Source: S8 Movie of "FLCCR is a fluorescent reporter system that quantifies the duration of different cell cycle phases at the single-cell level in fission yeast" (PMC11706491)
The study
The authors build FLCCR, a four-marker reporter strain of Schizosaccharomyces pombe, to time cell-cycle phases in single, unsynchronised cells, and use it to ask whether the MAP kinase Sty1 affects the cell cycle in unstressed cells.

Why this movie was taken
It is a control for chemical inhibition of Sty1. The cells are FLCCR with normal (not analog-sensitive) Sty1, in EMM minimal medium at 30°C with 10 µM 3-MB-PP1, the ATP analog used to inhibit analog-sensitive Sty1 (sty1-as). It was added just before imaging, without overnight pretreatment. Magenta: mCherry-Pcn1 (nucleus; punctate in S phase) and mCherry-RitC (cell membrane). Cyan: Sid2-GFP (spindle pole body and division site). Green: SynCut3-mTagBFP2 (nuclear in mitosis, cytoplasmic in S-G2). Single panel; maximum projection of a 3 µm Airyscan confocal stack, every 3 min. The caption says 10 h; the printed clock (read as h:min) runs 00:00 to 06:27. Scale bar 10 µm.

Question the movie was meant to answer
How do reporter cells with normal Sty1 grow and go through the cell cycle when the inhibitor is present?

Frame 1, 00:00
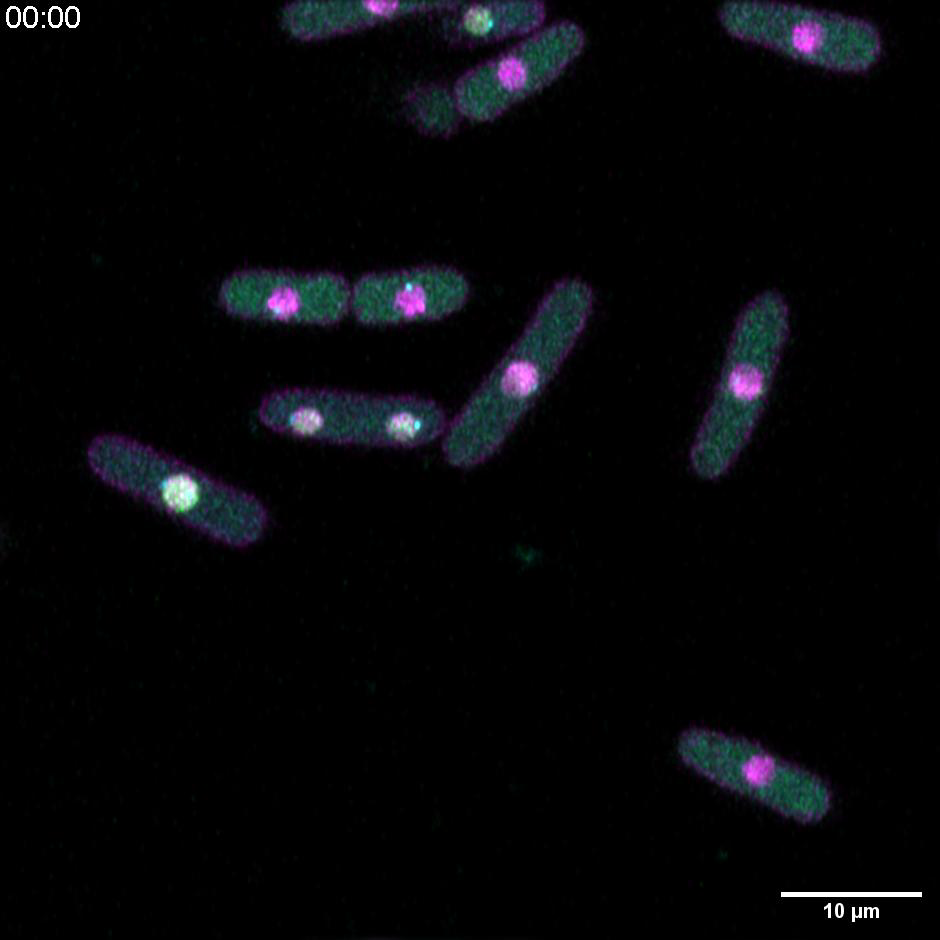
Fission yeast cells grow as rods by extending at their tips, spend most of the cycle in G2, and divide across the middle. Rising CDK activity drives mitotic entry, and Sty1 signalling can influence its timing: in other work, cells lacking Sty1 divide at a greater length [PMC6946801]. 3-MB-PP1 is designed to fit the enlarged ATP pocket of sty1-as. Normal Sty1 should exclude it, so this control asks whether the drug or the imaging disturbs the cycle by itself. The drug has only just been added, so this frame is essentially a starting point.

The population is unsynchronised. One cell, about 14 µm long, is in early mitosis: SynCut3 has concentrated in its single nucleus and left the cytoplasm, with Sid2 at the nuclear edge. Its neighbour has reached anaphase, its two nuclei about 7 µm apart and still holding SynCut3. Sid2 marks their outward-facing poles, more brightly at one, though focus could contribute to that difference. Another mitotic nucleus lies at the field edge. The longest cell, about 16 µm, touches the anaphase cell and already holds more SynCut3 in its nucleus than in its cytoplasm, so it is probably starting to enter mitosis.

A short, end-to-end pair, probably sisters, has already partitioned. Their SynCut3 is cytoplasmic and Pcn1 looks clumpy, suggesting replication, which in this yeast normally overlaps with septation and separation. Most remaining cells have one Pcn1-filled nucleus and cytoplasmic SynCut3, so they are in interphase; the longer ones, with smoother Pcn1, are probably in G2.

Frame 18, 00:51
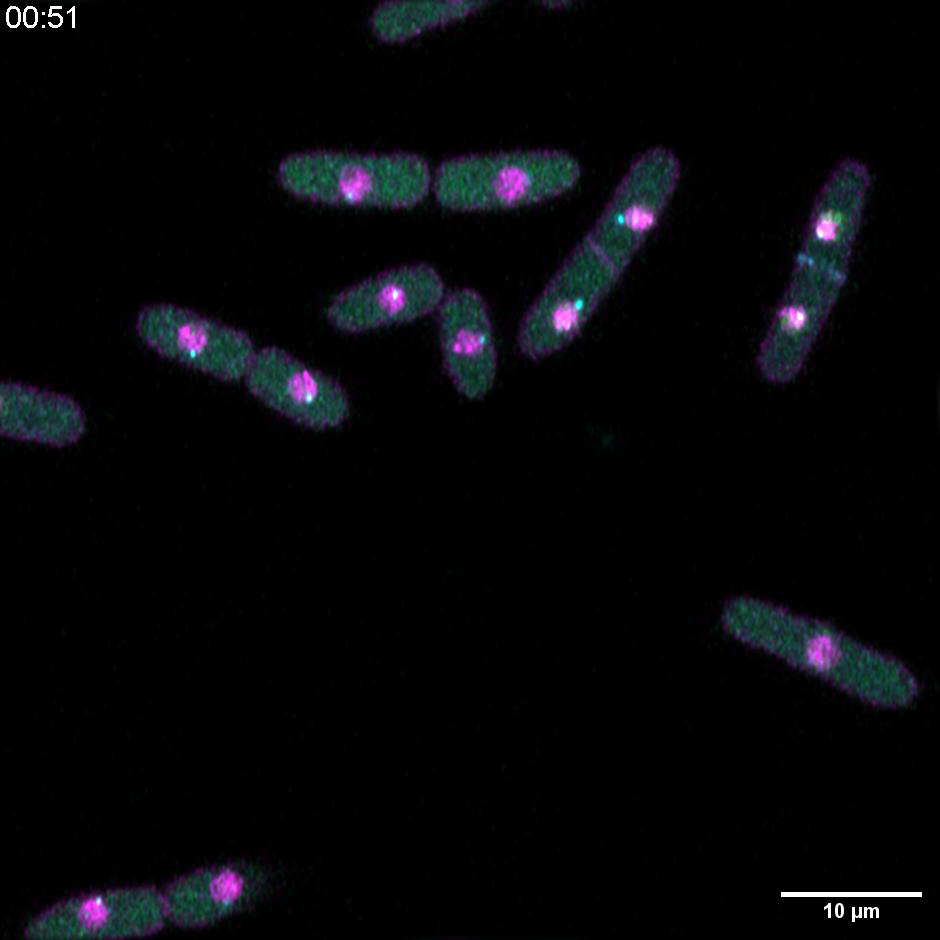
Four cells carry mitosis through to the division machinery, so neither drug nor imaging causes an early arrest. The anaphase cell recruits Sid2 to its middle by 00:09 while SynCut3 drains from its nuclei, consistent with falling CDK activity releasing the septation signalling network that Sid2 serves. Sid2 leaves by 00:24, RitC marks membrane between the daughters, and they hinge apart by 00:42, probably as septum-digesting enzymes cut them free. The early-mitotic cell repeats the sequence, its daughters pinched apart by 00:51.

Two long cells commit to mitosis after the drug was added, but approach it slowly. In the first, SynCut3 was already partly nuclear at 00:00; it climbs for about 15 minutes, jumps at 00:18-00:21, and the nucleus stretches at 00:27. The second imports partially from about 00:18, strongly by 00:30, and stretches by 00:36. The slow ramp could mean hesitant CDK activation, perhaps from handling or the start of imaging. They are about 16-17 µm long. The first is now partitioned by membrane; the second has Sid2 flanking its division site, probably a ring before closure. Pcn1 is clumpy in the newest daughters, suggesting S phase.

Interphase growth also continues: the lone cell lengthens from about 12 to 15 µm. Subtle timing effects would need an untreated comparison.

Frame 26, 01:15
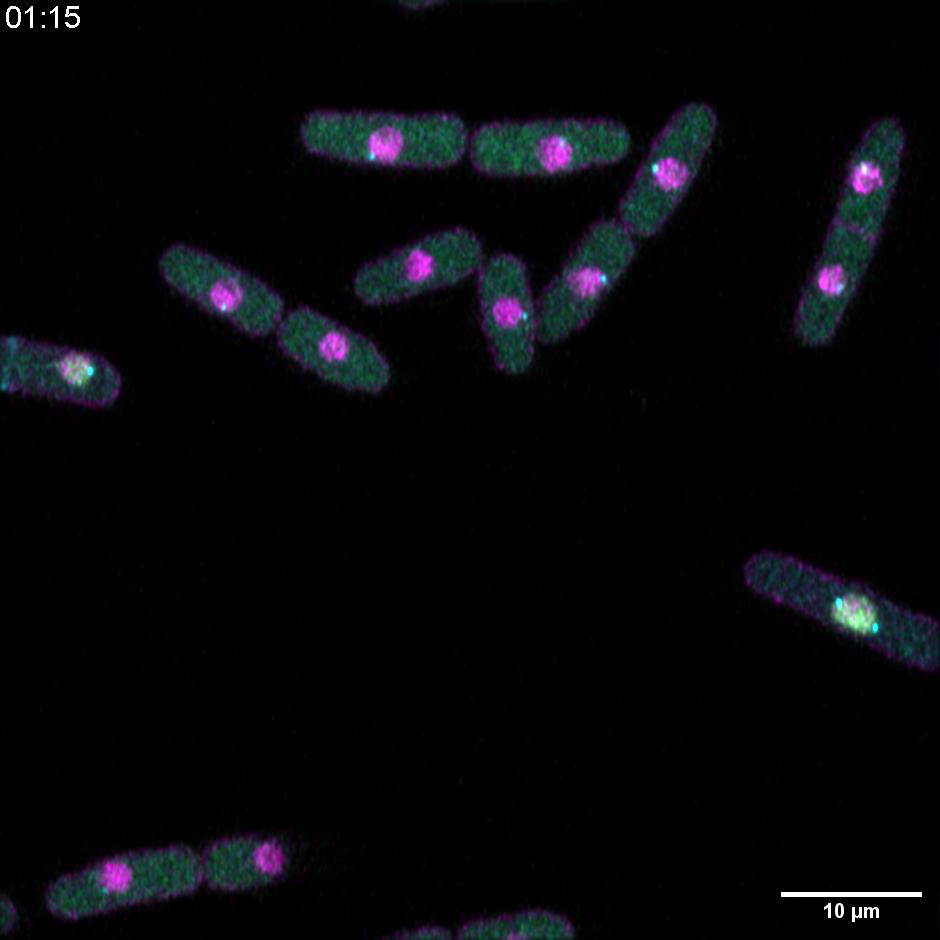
Two more cells enter mitosis, more than half an hour after the drug was added, so cells are still passing the G2-M transition. In the lone cell, SynCut3 begins concentrating in the nucleus at about 01:00-01:03 and has largely left the cytoplasm by 01:12, consistent with rising CDK activity. By 01:15 Sid2 marks two poles about 3 µm apart across a single nucleus, probably a short spindle before anaphase B. The cell at the field edge is further along because it started earlier: SynCut3 is visible in its nucleus, partly cut off by the edge, by 00:54-00:57. By 01:15 one daughter nucleus has moved toward the tip, with Sid2 at its pole and at the division site, about 21 minutes later.

The Sid2 ring noted earlier becomes a band across its cell by 00:54 and fades by about 01:06, leaving RitC-marked membrane, consistent with ring closure and septation. The older partitioned pair separates by 01:12.

Older daughters lengthen by about 1 µm. Pcn1 looks smoother in several, suggesting that replication is finishing.

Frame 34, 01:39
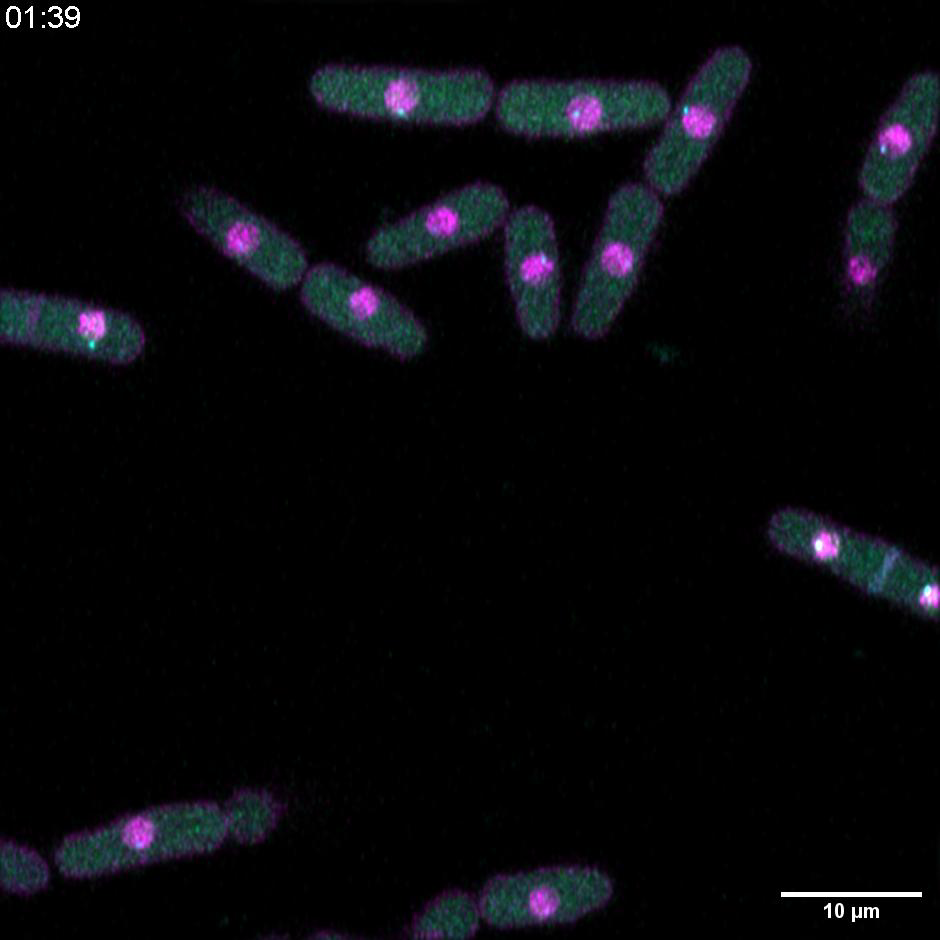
The lone cell runs through anaphase B and starts to divide, so with the drug present its spindle, mitotic exit and septation machinery all work in order. Its nucleus is stretched by 01:18 and split into two by 01:21; the two are about 10 µm apart by 01:24, when Sid2 first appears faintly at the middle. The nuclei then settle to about 8 µm apart, probably because the spindle has disassembled and no longer holds them toward the tips. SynCut3 mostly returns to the cytoplasm, consistent with CDK inactivation. Sid2 changes from two flanking spots at 01:24-01:27 to a line across the cell by 01:33, as expected when the ring closes and the septum grows inward.

The field-edge cell is further along: its Sid2 band fades by 01:36, leaving RitC-marked membrane. The right-hand partitioned pair now pinches and hinges apart, one daughter tilting out of focus.

No cell in view newly enters mitosis. The upper, probably G2 pair lengthens by about 1 µm each, to 12.5-13 µm, still short of the 14-17 µm seen at earlier mitotic entry.

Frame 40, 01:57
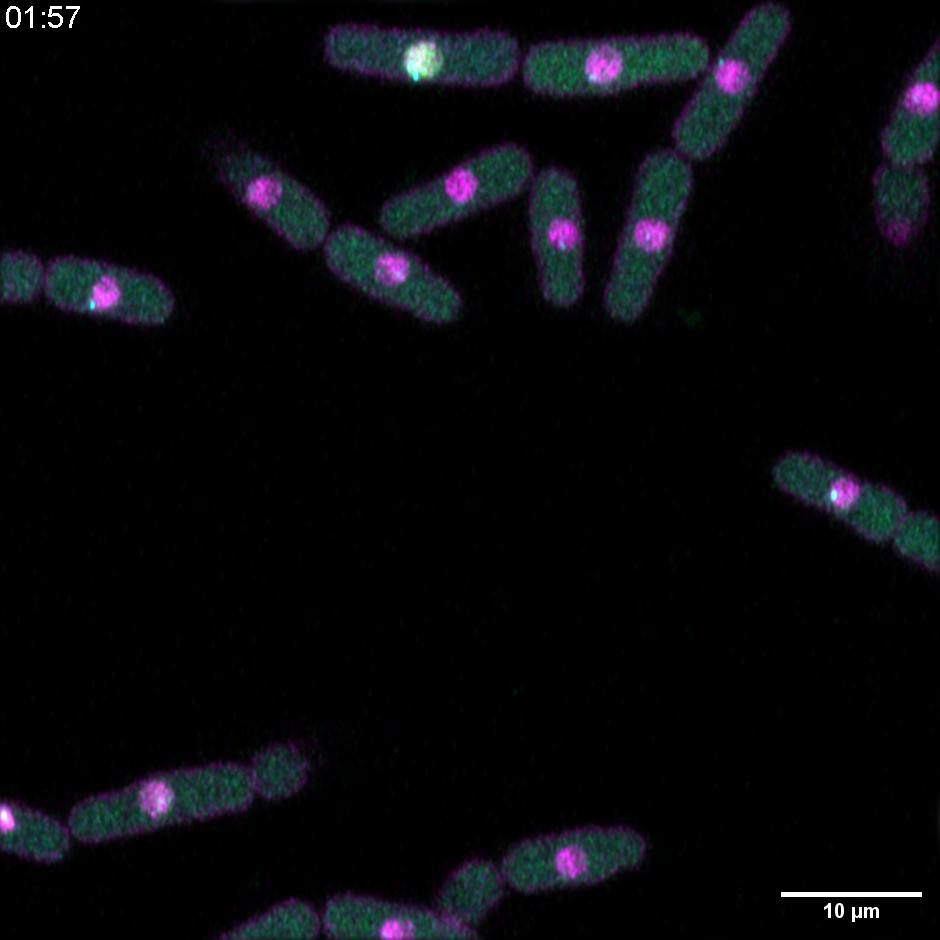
Growth brings one of the upper, probably G2 cells to mitotic entry almost two hours after the drug was added. At about 14 µm, its SynCut3 begins concentrating in the nucleus by 01:54, and by 01:57 the nucleus is bright while the cytoplasm has dimmed. Such a rapid shift fits the switch-like CDK activation known in fission yeast. Sid2 is still a single spot beside the nucleus, so pole separation is not yet visible. Its slightly shorter neighbour remains in interphase. A similarly long cell near the bottom has a slightly paler nucleus, possibly the first SynCut3 import.

The two dividing cells finish separating. The field-edge pair pinches apart by about 01:48; in the lone cell, Sid2 leaves the septum and the daughters pinch by 01:57. Their flat septal faces round outward, probably as turgor pushes on the new ends once the primary septum is digested. Pcn1 looks uneven in the field-edge daughter, suggesting S phase.

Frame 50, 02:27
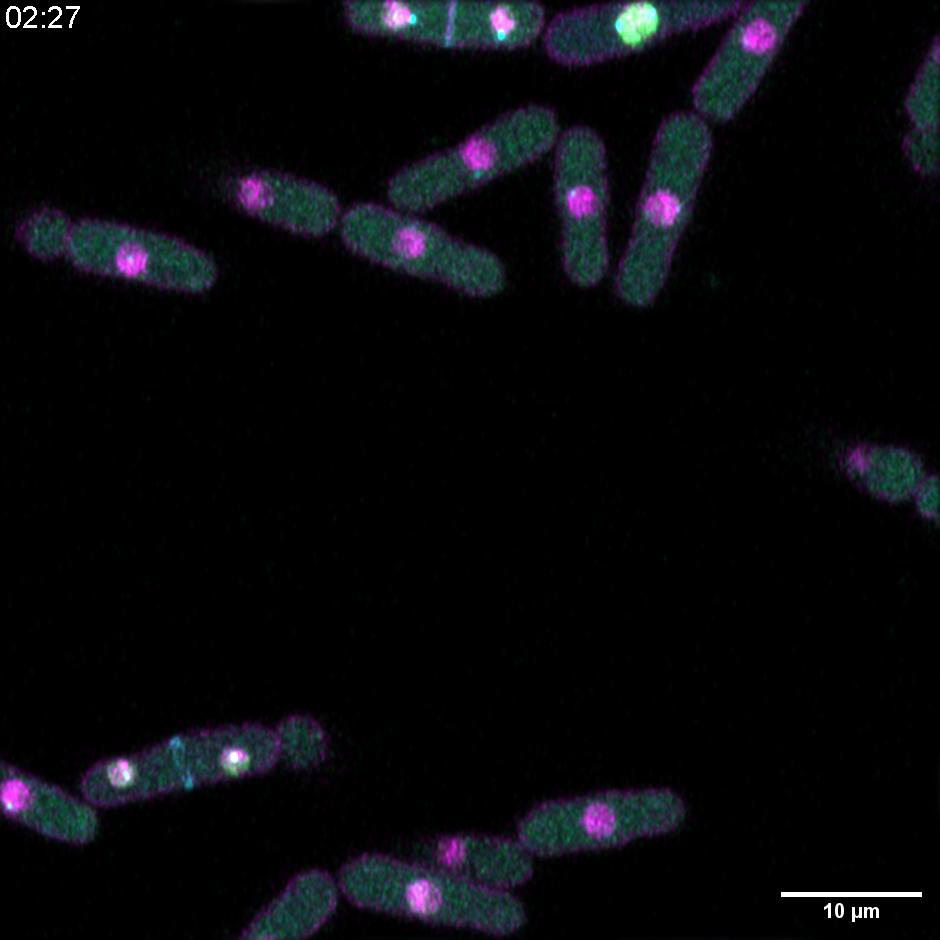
Three cells now go through the G2-M transition or mitosis with the inhibitor present, at a similar pace. The first upper cell, which began concentrating SynCut3 at 01:54, stretches its nucleus at 02:09, has two nuclei by 02:12 and shows Sid2 at its middle by 02:15, about 21 minutes after import began. Sid2 spans it by 02:18 and SynCut3 is largely cytoplasmic again by 02:27, fitting septation after CDK inactivation.

The pale nucleus near the bottom was indeed entering mitosis. SynCut3 is strongly nuclear by 02:06, and at 02:18 a thin bridge joins two nuclear masses, as expected of closed mitosis. They move from about 4 to 8 µm apart in three minutes, probably driven by anaphase B spindle elongation, and Sid2 flanks the division site by 02:24.

The first upper cell's neighbour follows about 20 minutes behind it, its nucleus SynCut3-rich by 02:18 but still single. The central interphase cells lengthen by about 1.5 µm without entering mitosis.

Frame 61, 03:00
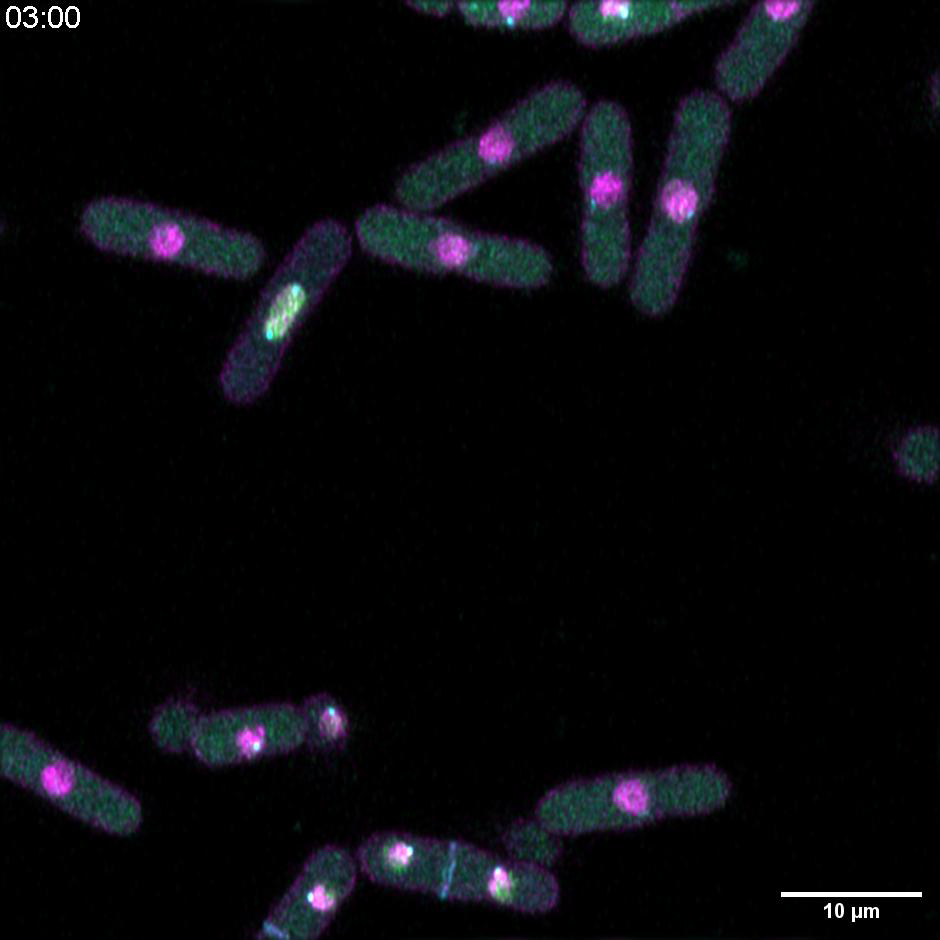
Three hours after the drug was added, cells still enter and finish mitosis. A bottom cell, about 13.5 µm long, raises nuclear SynCut3 gradually from about 02:30, has it strongly nuclear by 02:39, stretches that nucleus between two Sid2-marked poles by 02:48, and has two separate nuclei by 02:51. Sid2 appears faintly at its middle by 02:54 and spans it by 02:57, about 18 minutes after import was clear. The upper neighbour goes through anaphase by 02:33 and has Sid2 at its division site by 02:42. The pair behind the older Sid2 band separates by 02:54, one daughter tilting out of focus.

The tilted cell beside the central group settles flat, revealing a length of about 14.5 µm; that jump is reorientation, not growth. It is in mitosis, with SynCut3 nuclear and a probable spindle of 3.5 µm between Sid2 poles.

The longest central cell reaches about 16 µm with SynCut3 still mostly cytoplasmic, so size at mitotic entry varies between cells.

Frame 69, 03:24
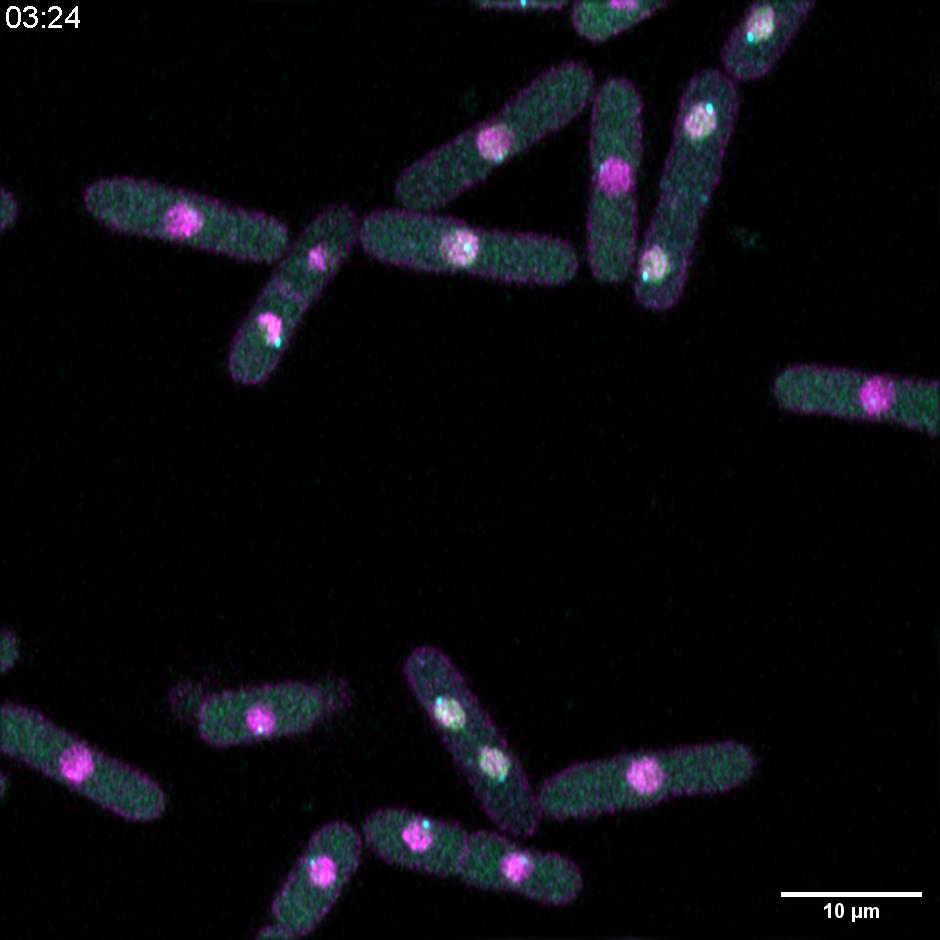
With the inhibitor present for more than three hours, the longest central cell enters mitosis at about 17 µm, so it was growing through a long G2 and was not blocked. SynCut3 is strongly nuclear by 03:09, Sid2 marks two poles by 03:12-03:15 and the nuclei separate by 03:21. They are now over 10 µm apart, near the tips, as expected of anaphase B spindle elongation, with faint Sid2 at the middle.

A bottom cell swings flat at 03:09, about 15 µm long, with SynCut3 import already under way. It has two nuclei by 03:24, matching that pace. At the top edge, a SynCut3-rich nucleus moves toward its cell tip with Sid2 leading, probably also anaphase. The lower central cell is now importing SynCut3 at about 16 µm, and its diagonal neighbour, of similar length, may be starting.

The formerly tilted cell goes from anaphase at 03:03 through a Sid2 band by 03:09 to RitC-marked partition by 03:24. The older septated pair loses Sid2 by 03:12 and begins pinching apart.

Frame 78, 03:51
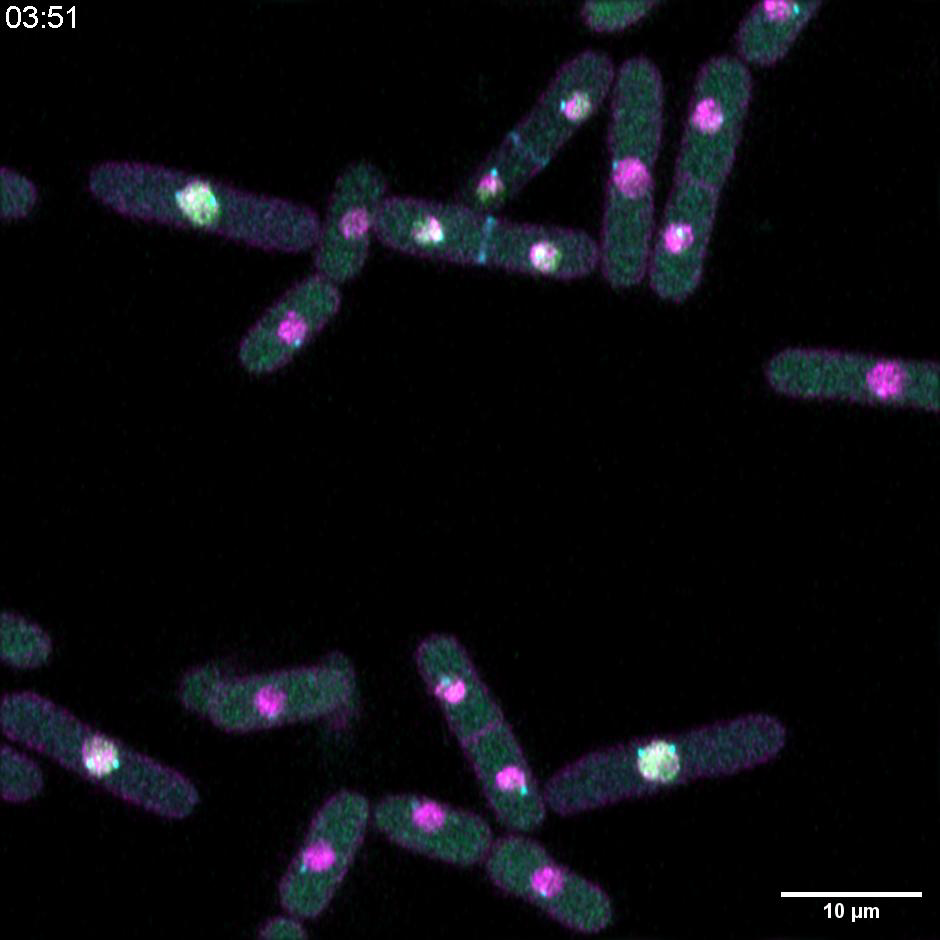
The population sends another five cells through mitotic entry or division, nearly four hours after the drug was added. The diagonal central cell was indeed entering mitosis and runs almost in step with its lower neighbour. Both have nuclear SynCut3 between paired Sid2 poles by 03:30, stretch their nuclei at 03:36 and have two by 03:39. Sid2 crosses the lower cell's middle by 03:48, again within about 24 minutes of import, so the drug is not visibly slowing spindle or septation steps.

Three long cells, at the left edge, upper left and lower right, switch SynCut3 into the nucleus by 03:48. The two lying fully in view are about 16.5-17.5 µm long, at the top of the 14-17 µm range of earlier entries. This may be cell-to-cell variation or a drift under these conditions; an untreated comparison would be needed to tell.

The two cells in anaphase at 03:24 build and lose their Sid2 bands, leaving RitC-marked partitions by 03:51. Their uneven, bright Pcn1 suggests S phase before separation. Two older pairs pinch apart.

